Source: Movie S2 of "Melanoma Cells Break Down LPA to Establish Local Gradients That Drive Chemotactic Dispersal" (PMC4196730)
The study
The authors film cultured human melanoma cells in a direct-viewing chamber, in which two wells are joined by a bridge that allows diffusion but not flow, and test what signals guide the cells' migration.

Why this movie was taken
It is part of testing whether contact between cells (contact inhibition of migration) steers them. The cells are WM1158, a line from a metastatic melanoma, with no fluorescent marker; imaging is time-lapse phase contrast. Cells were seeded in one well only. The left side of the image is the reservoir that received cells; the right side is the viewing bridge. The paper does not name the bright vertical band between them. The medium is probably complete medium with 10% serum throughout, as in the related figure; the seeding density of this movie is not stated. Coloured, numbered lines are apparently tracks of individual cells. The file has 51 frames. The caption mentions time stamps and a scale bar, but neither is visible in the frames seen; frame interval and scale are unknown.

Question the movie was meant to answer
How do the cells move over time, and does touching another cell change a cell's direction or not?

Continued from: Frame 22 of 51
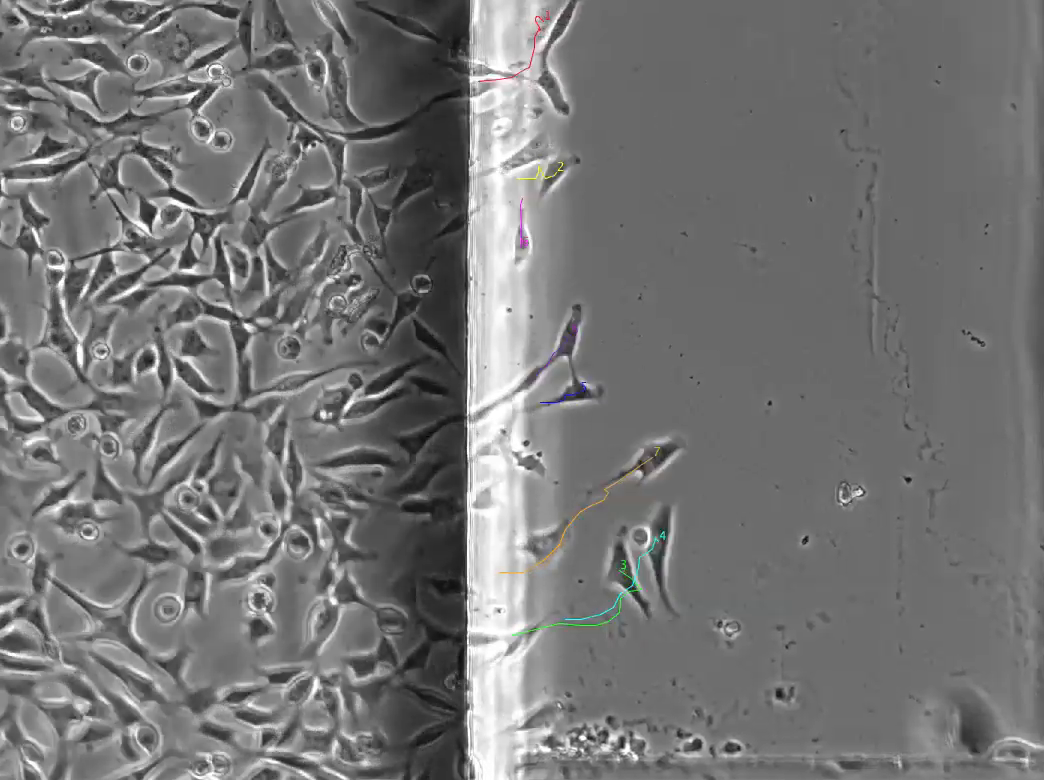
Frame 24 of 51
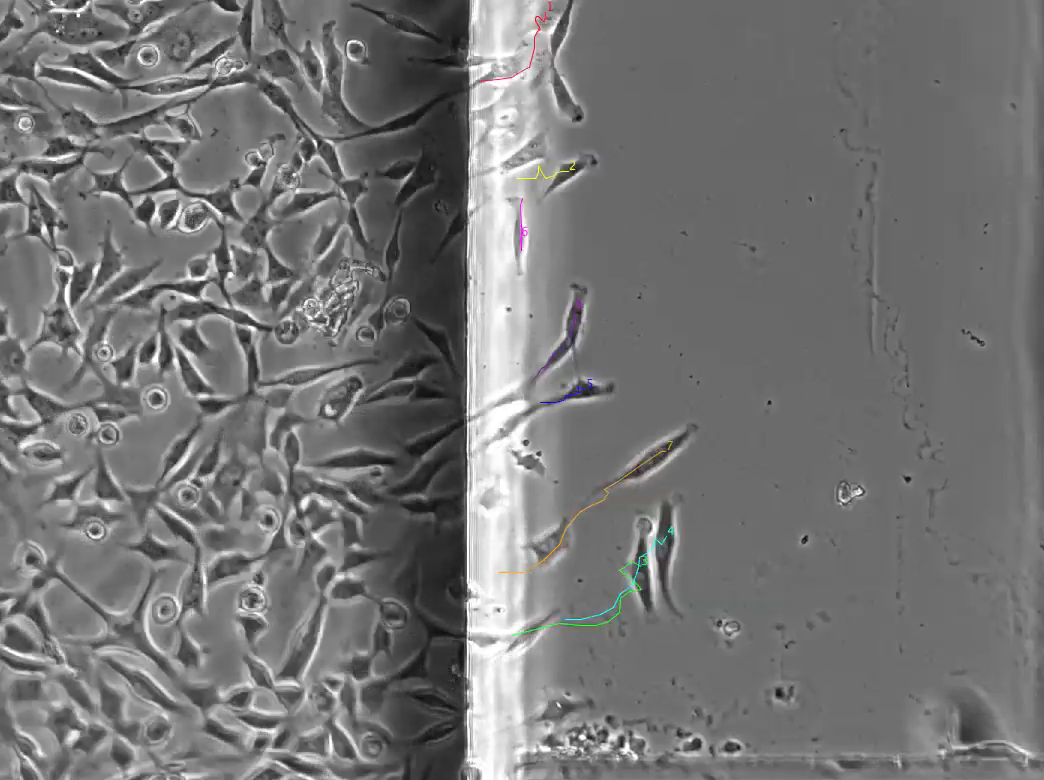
The leading pair of melanoma cells closes up again, which weakens my reading of their separation as contact-induced redirection. Cell 3 swings back outward, lengthens and lies parallel to cell 4 with only a narrow gap, its upper tip now at the small round body that lay between them. Lasting repulsion should have sent cell 3 away, so its brief retreat was more likely a fluctuation in protrusion or a partial loss of adhesion.

Cell 7, with open substrate ahead, stretches into a spindle and keeps its outward heading, while its companion extends a wedge toward it. Cell 2 also lengthens outward. Cell 5 straightens outward as another process reaches its rear from the band, and a faint strand still seems to link it to its diverging partner. Cell 6 elongates along the band and its track slips back slightly without a neighbour ahead, so reversal does not require contact.

In the well, a spindle rounds up abruptly by this frame, perhaps entering mitosis.

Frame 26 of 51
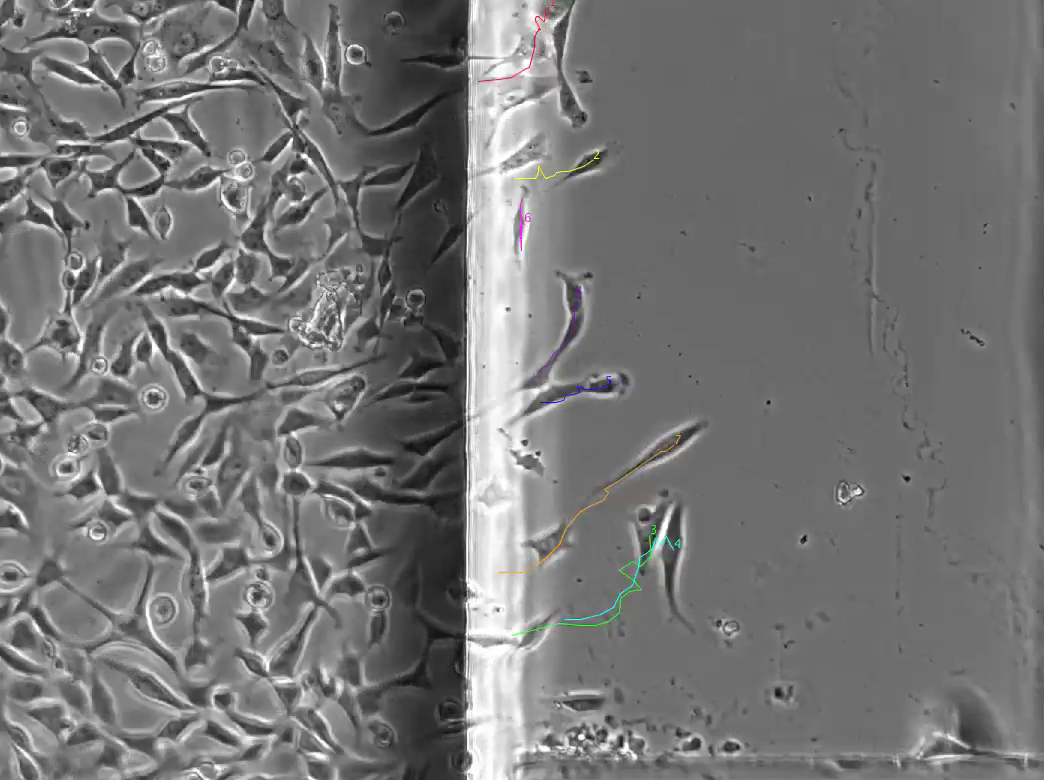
The leading melanoma cells again sit side by side, and contact still does not drive them apart. Cell 3 shortens, then slides along cell 4's flank, its track turning steeply along its neighbour. Cell 4 shifts slightly outward while keeping its orientation and long trailing process. A push or mild repulsion could explain that shift, but cell 3 again closes in rather than recoiling, as expected if contact inhibition is weak.

Near cell 1, a large, flat cell has spread across the band up to the flank of the outward-pointing spindle. A small ruffle now shows on the spindle's far side, possibly the large cell's lamella already reaching past it.

Cell 5 thickens and extends outward with the body from the band close up behind it, and the faint strand to its former partner is no longer visible, probably retracted or broken. The partner splays its front into a broader, forked edge. Each is probably polarising on its own. Cells 2 and 7 advance modestly with open substrate ahead, whereas cell 6 slips back along the band despite having space.

In the well, one cell stretches into a long spindle until its tip meets a cluster of neighbours, but what that contact does next remains unseen.

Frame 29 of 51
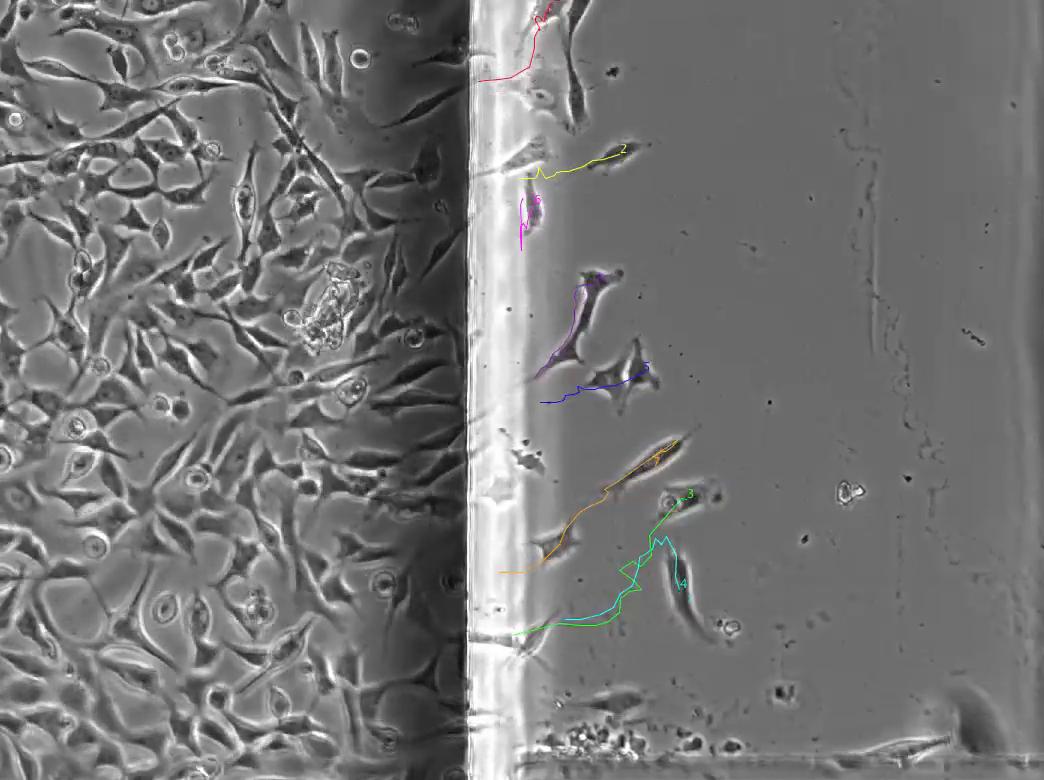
The leading pair of melanoma cells finally parts, a stronger candidate for contact-induced redirection than their earlier, brief separation. Cell 4 turns back along the band, sliding toward its long process, while cell 3 keeps its outward heading and passes the point where they touched. The break is clear by frame 28 and still open now. Cell 4's reversal could be contact inhibition, but it follows prolonged contact and cell 3 does not turn, so loosened adhesion or spontaneous repolarisation would also fit.

Near the upper band the opposite happens. The large cell presses against the flank of the outward-pointing spindle, and a ruffling edge, probably its lamella, works outward on the spindle's far side. A protrusion that reaches past a neighbour has not collapsed on touching it, and the spindle does not yet withdraw.

Cell 6 reverses with no visible collision, heading outward and toward the cell behind cell 2. Cell 7 slips back although its front is free. Cell 5 becomes branched, with a bright cleft where the cell that followed it probably lies against it.

In the well, a round cell splits into two adjoining daughters by frame 27, three frames after it rounded, and one has darkened by now, probably beginning to flatten.

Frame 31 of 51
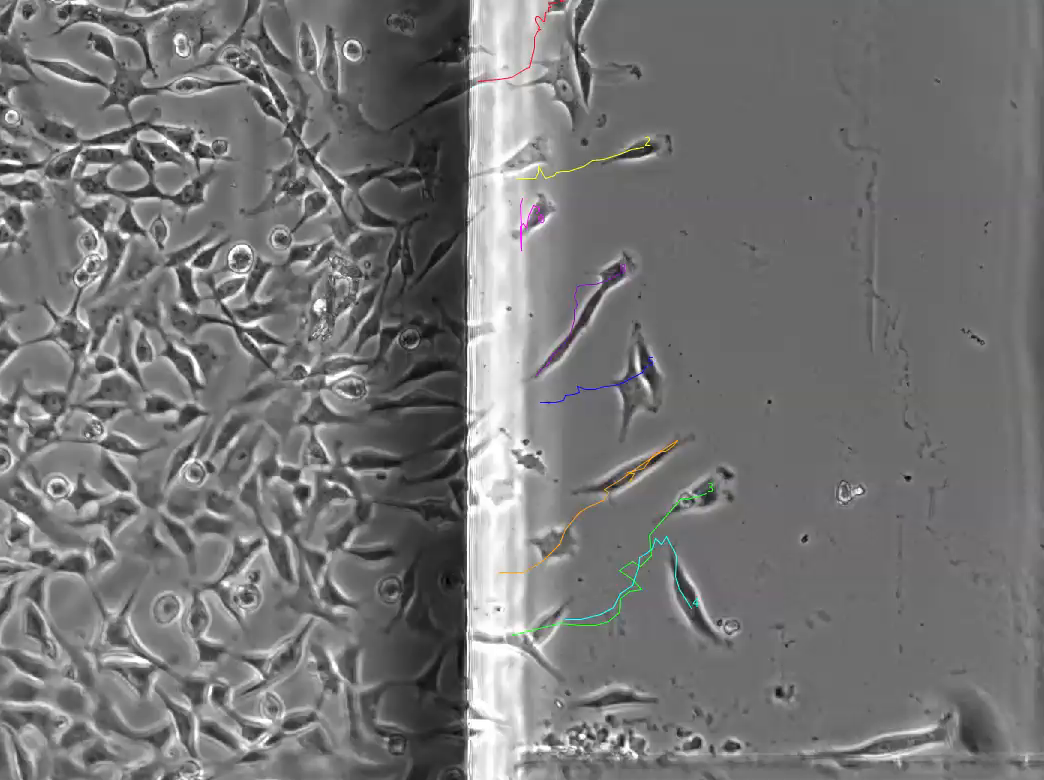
The separated leaders keep moving apart after contact is lost. Cell 4 crawls steadily along the band and slightly outward, while cell 3 advances outward, so the gap between them widens. Cell 4's turn has therefore become a sustained new polarity rather than a wobble. Contact could have triggered it, but persistence alone would maintain it now, and cell 3 still has not turned.

Other contacts argue the other way. The large cell brings its body up to the spindle's flank and stretches a long, ruffling process onto open bridge on the far side, so it appears to be crossing its neighbour. The spindle's tip begins to shorten, a possible one-sided response. Cell 5 draws in its side branch and stands more parallel to the band, with the bright cleft still splitting it lengthwise, so two flank-to-flank cells are more likely, apparently touching without recoil. Its former partner loses its fork and becomes one outward-pointing spindle. Cell 2 advances into open space, but cell 7 lengthens backward and slips further despite a free front.

At the lower band, another cell sends a forked pair of processes onto the bridge. In the well, the recent daughters both flatten, while a spindle abruptly rounds up by this frame, perhaps entering mitosis.

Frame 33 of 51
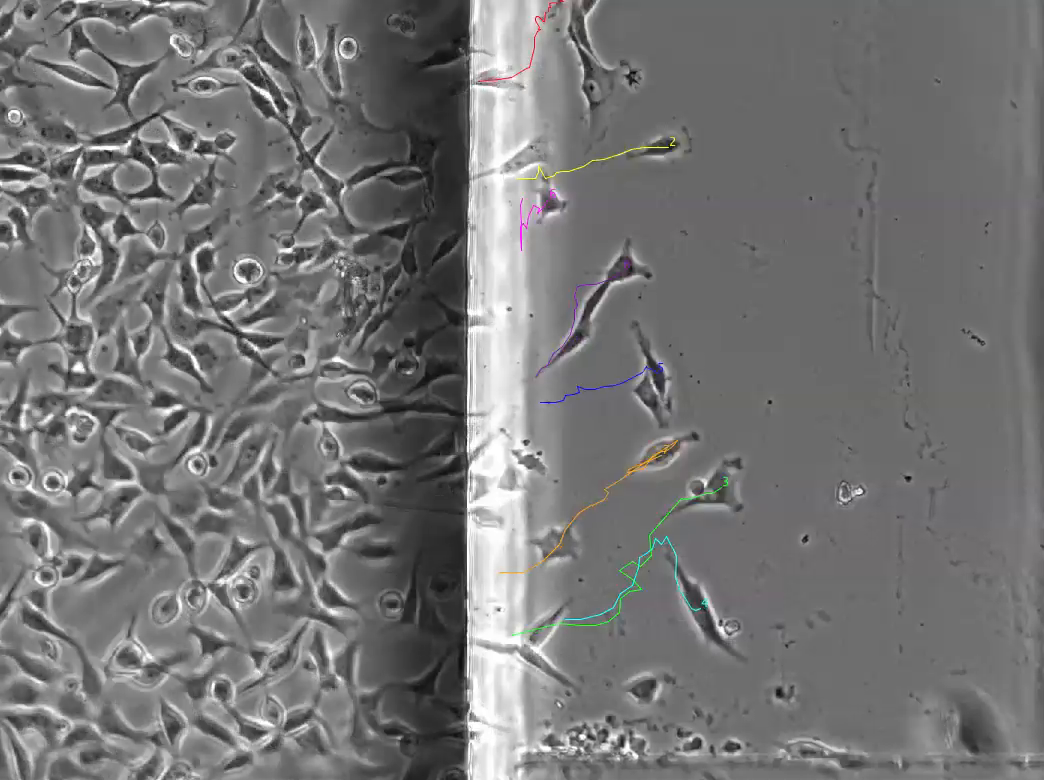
The large melanoma cell completes its crossing while the cell it crossed gives way. It now lies on the open bridge with a ruffled front facing outward, and the spindle it met draws back along the band, still joined to it by a thin process. Only one of the two is deflected, so contact may redirect the spindle, but it clearly does not stop the large cell.

The former leaders keep their separate headings with no further contact. Cell 3 spreads a broad, multi-lobed front into open bridge, and the small round body at its rear advances with it, so it is probably attached. Cell 4 lengthens at its far tip, but its body slows along the band and edges outward. Cell 5 now looks more clearly like two cells, a slim spindle with a shorter body against its well-facing flank, close without recoil. Cell 2 advances outward alone.

Shape cycles also run without collisions. Cell 7 draws in its long rear and becomes compact, as when trailing adhesions release. The long cell at the bridge's lower edge abruptly loses its outer extension by frame 32, with no other cell visible there, so retraction alone is poor evidence of contact inhibition.

In the lower well, a spindle rounds up beside two already round cells, possibly entering mitosis.

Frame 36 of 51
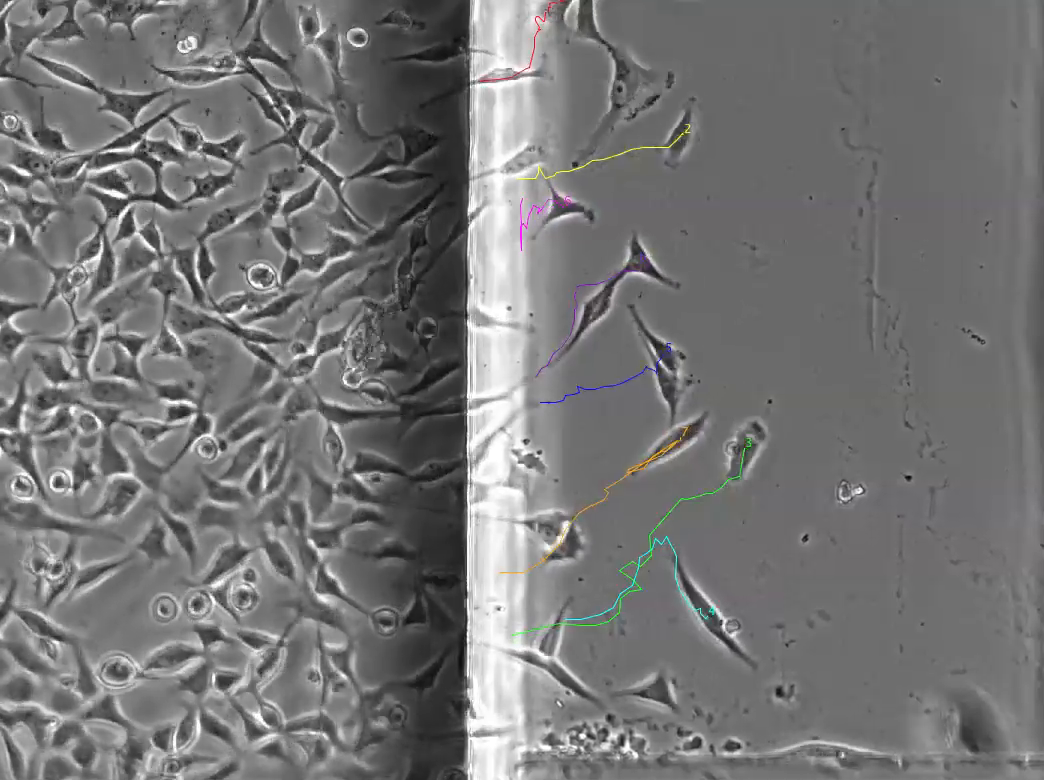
The leading melanoma cells change direction here without hitting anyone, so contact is not needed for a turn. Cell 3 loses its broad outward front by frame 35, narrows into a spindle parallel to the band and then crawls along it, its track bending almost at a right angle with open bridge around it. The small round body still rides on its flank. Competing protrusions probably settled on a new front.

Cell 2 first becomes compact, then re-elongates across its old axis and veers toward the large cell above, whose broad edge spreads toward it. They do not clearly touch, but cell 2 turns toward a neighbour rather than away.

Cell 7 stretches outward again and recovers lost ground. Cell 5's former partner now looks like two cells in tandem, touching tip to rear without recoil. Near the band, another body reaches cell 7's old companion, whose response is still unclear.

In the lower well, a triangular cell rounds up, possibly entering mitosis, while the three neighbouring round cells stay round.

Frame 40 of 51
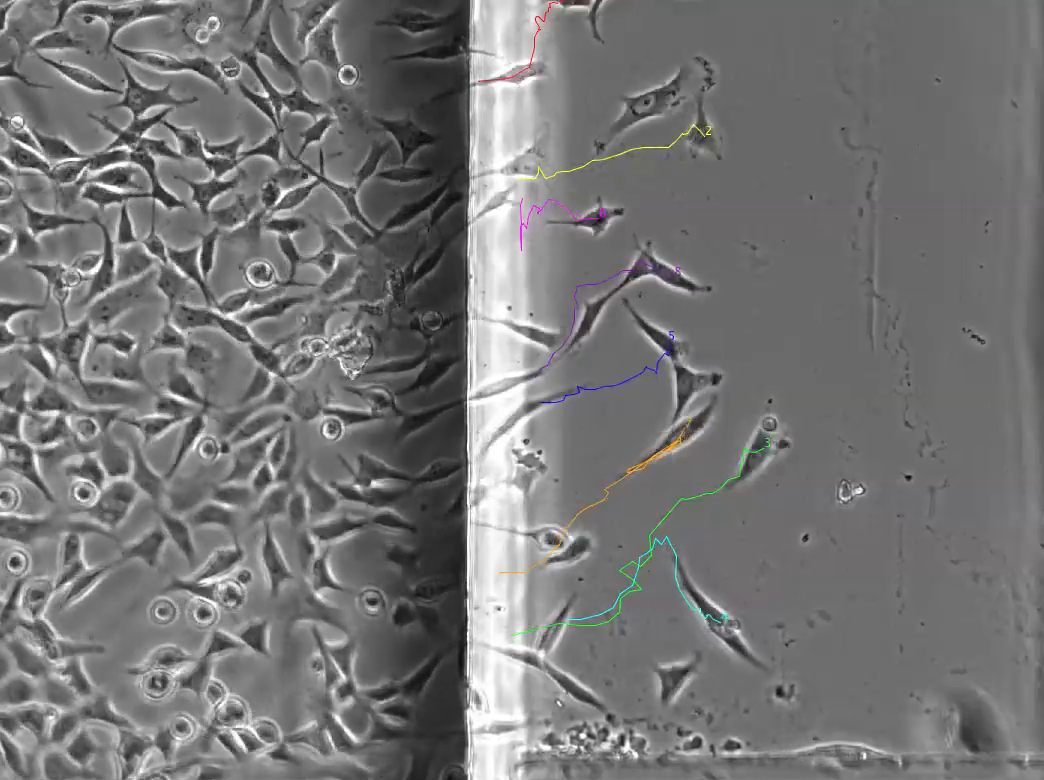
The melanoma cells meet on the bridge without an abrupt recoil. Cell 2 and the large cell above it converge until the large cell's outer edge lies at cell 2's upper tip, probably touching. Cell 2 spreads into a triangle there, and its track has just begun to bend away, while the large cell holds its place. Beside cell 5, the two flank-to-flank cells slide almost end to end, and the lower one sends a new process outward. This rearrangement needs no repulsion.

In the tandem group, the rear segment proves to be probably two cells. One slides forward until it lies against the rear of the front cell (now 8), while the other stays behind, joined by a thin process. Cell 8 stretches outward, but the middle cell closes the gap instead of turning away. Cell 3 bends outward again without meeting a cell, so its turn along the band was brief. Cell 6 narrows and crawls outward, trailing a thin tail. Behind them, more long processes cross the mid-band, extending the outward supply of cells.

In the lower well, the three neighbouring round cells are still round. Such prolonged rounding could mean stalled division, dying or loose attachment, so mitosis looks less certain for them.

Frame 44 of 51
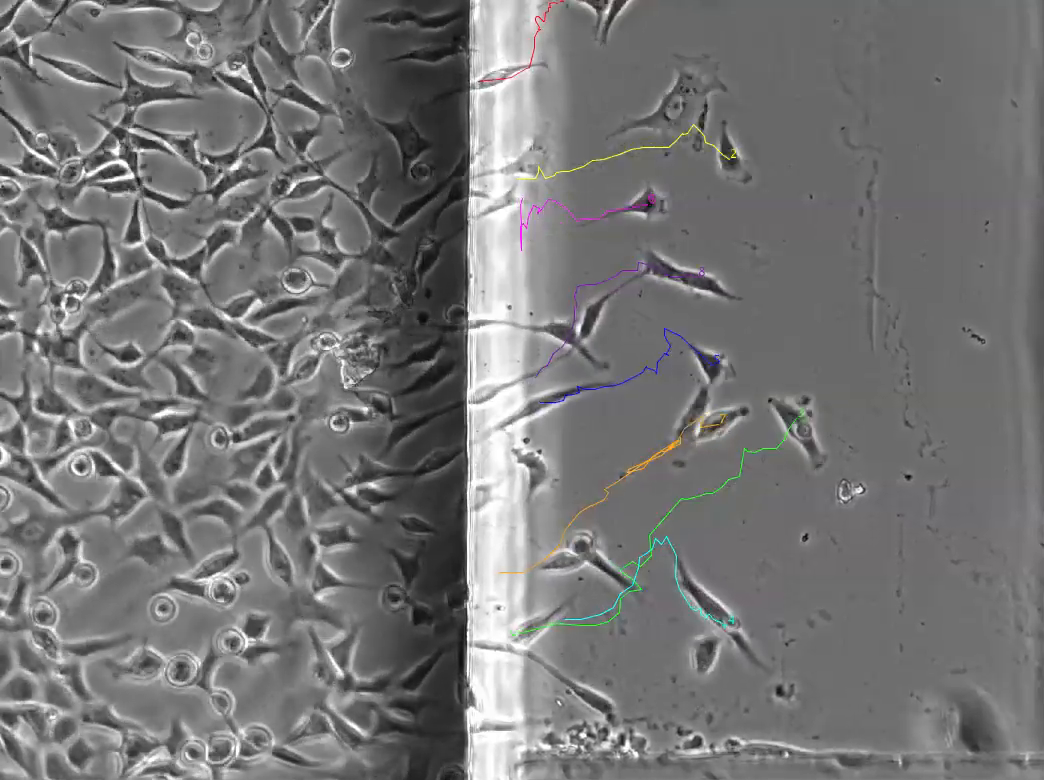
The melanoma cells give their best case yet for turning after contact, alongside another pair that does the opposite. Cell 2 narrows, leaves the large cell above it and crawls outward and away, its track bending sharply at the meeting place. Contact inhibition could do this, but the large cell does not recoil: it spreads a broader fan where it stands. Cell 7 closes on cell 5's lower partner, which draws in its outward process and slides toward it. Apparently touching that partner, cell 7 swings outward past it and does not reverse.

Cell 5 pulls in its rear process and moves outward, and cells 3 and 6 advance with open space ahead, cell 3 after briefly splaying several processes. The cell below cell 4 becomes compact and moves toward it. Cell 8 extends outward with the middle cell still lying against its rear, and a thin process still reaches back to the rear cell of the group. Near the band, the cell beside cell 7's old companion has rounded up and now pushes out a long process, with no division visible.

In the lower well, one of the three persistently round cells shifts abruptly by this frame while staying round, so loose attachment now seems likelier than mitosis for it.

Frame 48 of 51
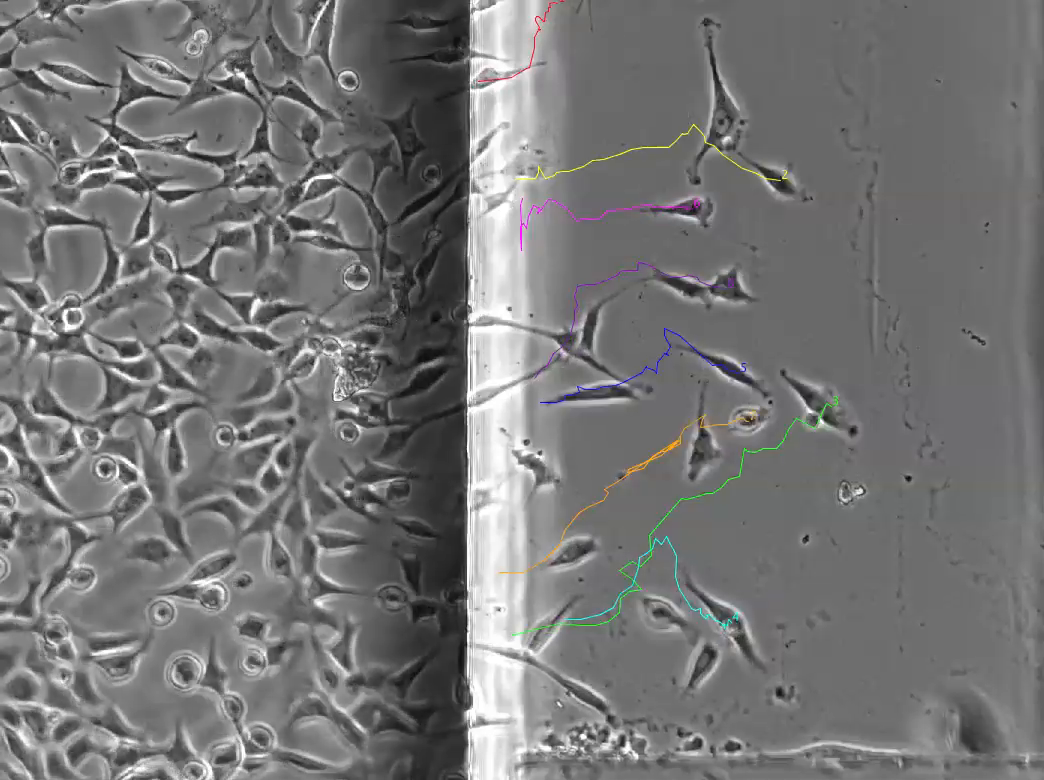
The melanoma cells keep spreading outward, and the best case for turning after contact becomes weaker. Cell 2 stretches into a spindle and persists on its new heading, but the large cell it left does not move away from it. That cell loses its fan, shifts its body toward cell 2's rear and draws out a long process along the band. Whether this process is a new front or a trailing tail is unclear.

Cell 7 passes cell 5's former lower partner, then becomes round and bright, perhaps entering mitosis or losing adhesion. The partner forks and moves along the band, a possible repulsion, yet cell 5 extends toward cell 7. Lower down, two neighbours separate: one stays near the band while the other, recently round, re-elongates and crawls toward cell 4's flank without reversal. Cells 3 and 6 advance with free fronts, and so does cell 8, now clearly two bodies in line, its close follower still against its rear. Contact is not needed to sustain outward movement, and contact from behind does not stop it.

In the well, a round cell glides toward the bridge without spreading, probably loosely attached rather than crawling.

